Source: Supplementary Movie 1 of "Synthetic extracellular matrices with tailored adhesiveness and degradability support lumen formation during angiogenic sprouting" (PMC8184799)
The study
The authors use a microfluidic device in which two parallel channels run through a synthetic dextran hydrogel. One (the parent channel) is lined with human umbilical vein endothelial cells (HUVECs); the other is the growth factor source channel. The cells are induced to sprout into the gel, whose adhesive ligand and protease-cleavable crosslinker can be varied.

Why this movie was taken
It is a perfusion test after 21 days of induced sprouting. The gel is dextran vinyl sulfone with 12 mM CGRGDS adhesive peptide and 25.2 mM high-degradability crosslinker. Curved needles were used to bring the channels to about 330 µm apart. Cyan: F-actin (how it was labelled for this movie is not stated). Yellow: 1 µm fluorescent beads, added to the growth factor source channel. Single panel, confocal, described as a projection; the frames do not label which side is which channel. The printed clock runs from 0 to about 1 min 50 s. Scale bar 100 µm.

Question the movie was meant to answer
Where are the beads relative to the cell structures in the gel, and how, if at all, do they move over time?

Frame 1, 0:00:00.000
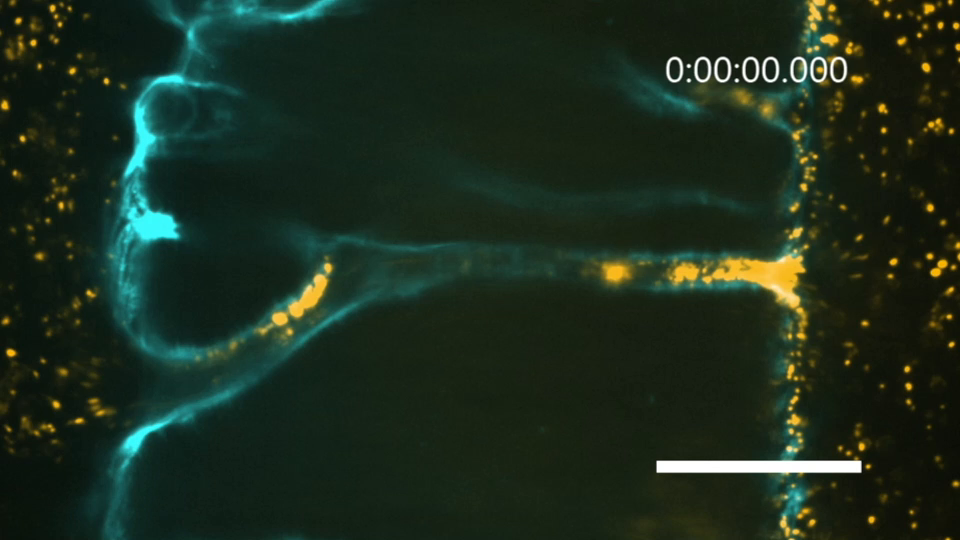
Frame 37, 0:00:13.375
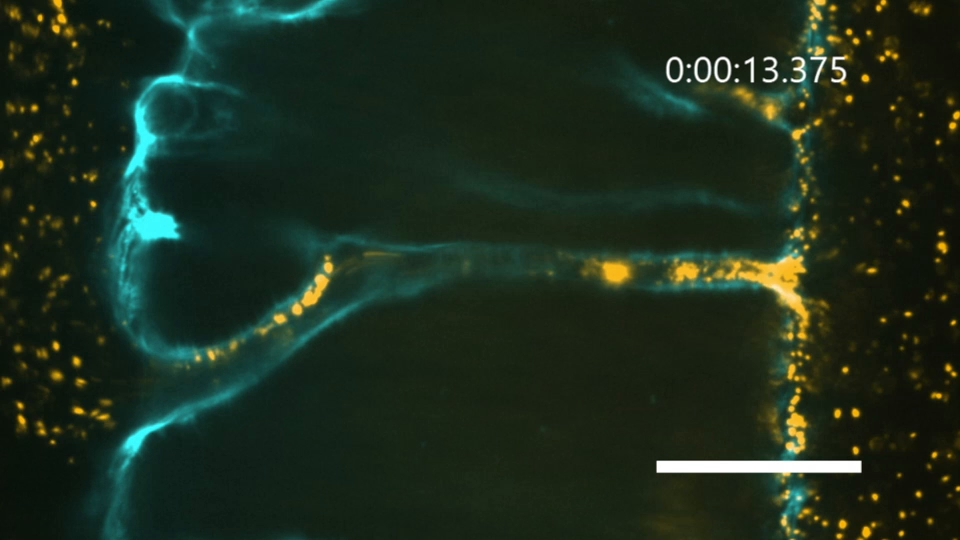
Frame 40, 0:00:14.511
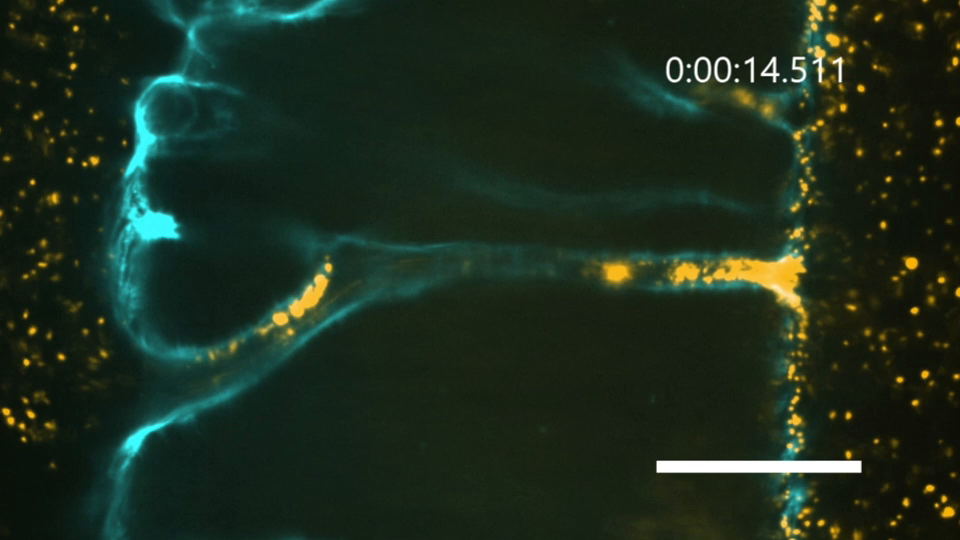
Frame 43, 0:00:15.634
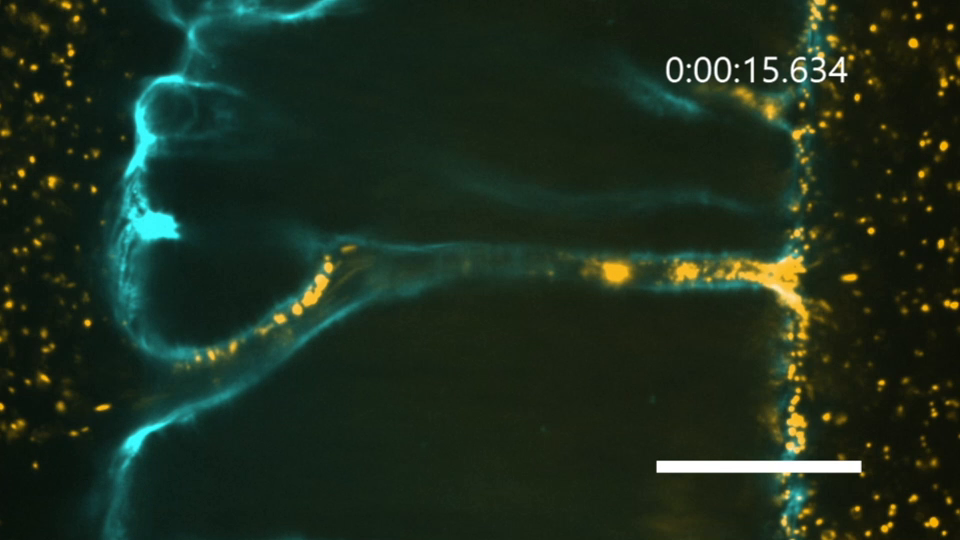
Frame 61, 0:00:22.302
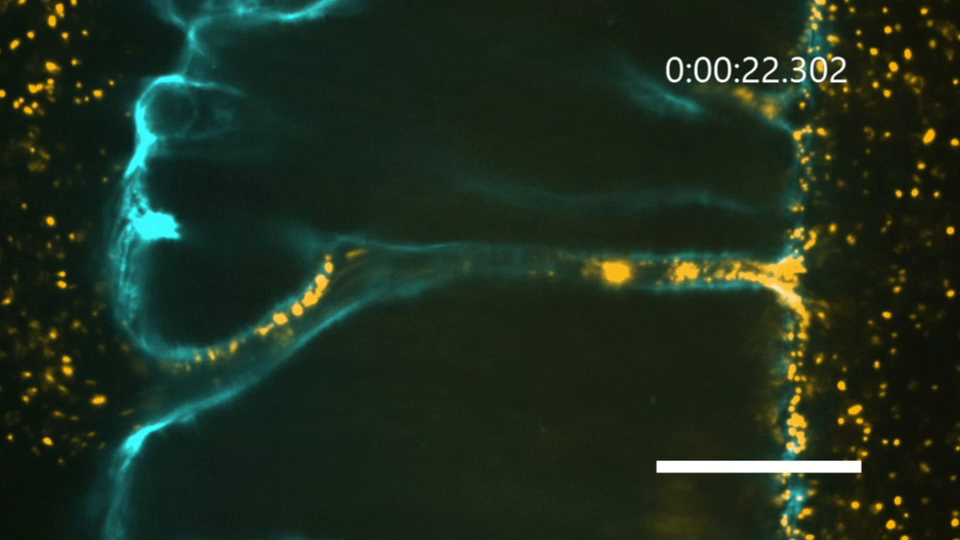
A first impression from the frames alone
A clump grows in a straight stretch of lumen with no visible narrowing. Frames: the actin walls run nearly parallel past the clump with no obvious constriction, yet beads collect there, while most of the next 100 µm of tube holds few stuck beads. The notes measured about a quarter more area by the end. By eye the added material seems to lie toward the source side, but drift has not been excluded. Inference: something local may catch beads, such as a cell bridge, an incomplete septum where two lumens joined, a bulging nucleus, a dead cell or a sticky cell surface. Remnant septa are plausible where separate lumens connect, so the clump could mark a fusion site.

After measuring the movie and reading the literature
A bead clump grows inside an open vessel
In one movie of one chemically fixed, lab-grown vessel, flowing beads kept adding to a clump at one spot without closing the tube, but what caught the first beads was not seen, and nothing shows that it was a leftover wall between two joined vessels.

Two things cannot be tested here: whether the tube is narrowed at the clump, because its walls blur exactly there, and what caught the first beads, because the clump is present from frame 1. Everything below concerns one clump in one vessel in one movie.

The vessel is open: beads keep streaking through the wide bend, and that signal does not fall between the first and second halves (18.9, then 21.2). Some beads stick, and one clump in the straight part grows.

A trap had to be removed first. The recording jumps between two appearances; when the clump looks larger, the mouth plug looks smaller (r = -0.92), as a change in focal depth would give. Comparing like with like, after drift and background correction, the clump grows in both appearances and in 10 of 10 threshold combinations, by 43% and 34% at the middle threshold. It grew more than any of the three other deposits measured, but two of those also rose slightly in one appearance (second mass 10%, plug 3%), so the growth is not unique, and a small contribution from slow focus drift remains possible.

Where the material is added is less secure than the growth. In appearance B it favours the presumed source side in 15 of 15 combinations; in A in only 9 of 15. The one clean arrival, near 100 s, joined the downstream edge.

Is the site special? Supplementary Fig. 18a appears to show the same vessel mirrored, with a small bead spot in the tube and no dense mouth plug. Registration on seven landmarks places that spot within the clump's length but about 8 um from its centre, near the landmark error of up to 12 px, or 6 um. That supports a fixed retaining spot without proving it, and the order of the two recordings is not stated.

The cause is open. No septum is resolved in the low-resolution actin panel of Fig. 5a, and the faint transverse actin bands lie downstream, where few beads stick. A nucleus bulge, debris, kink, sticky patch or lodged aggregate would serve. The authors say cells were fixed before beads were added, so physical deposition is the simplest reading (about 0.75); a fusion-site septum is about 0.08.

The nearest opened paper, PMC5298679, shows deposits growing toward the inlet of a constricted microchannel. What remains new is only the setting. The source paper shows the clump but does not discuss its growth in the passages read. A practical caution, from this one vessel: a bead perfusion test can add deposits to the lumen within two minutes.

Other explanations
1. Focus or projection change imitating growth (about 0.12 as sole cause). For: abrupt jumps are large; two other deposits also rise slightly in B, and slow focus drift was not independently measured. Against: growth persists within both appearances; the plug and second mass do not rise in A; a local patch appears at 99.7-100.8 s.
2. Pre-formed aggregate that lodged, then collected beads (about 0.25 as the starting event; compatible with the best explanation). For: 1 um beads in a roughly 17 um tube would not easily bridge, and the clump is compact from frame 1. Against: only if Supp. Fig. 18a is earlier, when the deposit was a spot of about 5 x 9 um. The clump's formation is not in the movie.
3. Remnant septum or lumen-fusion site (about 0.08). For: the authors say thin leading ends open last and the clump is nearer the source side. Against: no transverse actin is resolved at the clump in the low-resolution actin-only panel of Fig. 5a; faint transverse bands are at x about 440-550, where few beads stick. Untested in 3D.
4. Nucleus bulge, dead cell, debris, kink or sticky wall patch as the starting feature (together the likeliest, not separable). Fig. 5b,c show nuclei bulging into lumens of other samples; nuclei are not shown in this movie.
5. Uptake by living cells: not expected after fixation.

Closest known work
Nearest: PMC5298679 (opened): particles deposit at a microchannel constriction, the area grows, extends toward the inlet and fluid still passes at first. Same: growing deposit in a channel still open. Differs: PDMS with a built constriction. What is left as new: only that this happens in one fixed endothelial neovessel during a perfusion test.
PMC4980593 (opened): polystyrene deposits on the upstream side of bottlenecks; differs: 5 um filter channels.
PMC9803713 (opened): several unconnected clogs along a channel, growing upstream; wall adhesion starts clogs in channels much wider than particles; differs: tapered artificial channel.
PMC6190999 (opened): simulated wall attachment and aggregation in straight channels; differs: model.
PMC8044977 (opened): 1 um microspheres used to score lumens in collagen sprouts; no clump growth in passages read.
PMC8380458 (opened): unfused luminal pockets in zebrafish rasip1 mutants; no beads.
PMC12369462 (abstract only): dendritic colloid build-up.

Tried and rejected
Went against the reading: source-side bias in A (9 of 15 combinations; 46% of integrated signal); two other deposits rising in B (+10%, +3%); clean arrival on the downstream edge; registration of Supp. Fig. 18a about 8 um off centre. Rejected methods: raw first-to-last area (contaminated by the 13-16 s jump); drift from mid-tube and lower-wall actin (near zero while stuck beads moved); actin unmixing and width under the clump (saturation and halo); transients at 22, 81 and 92-95 s as arrivals (they reverse). Flow direction and flow beside the clump were not measured. Literature searches for bead clumps in engineered vessels or septa revealed by beads gave no match; the search was limited.

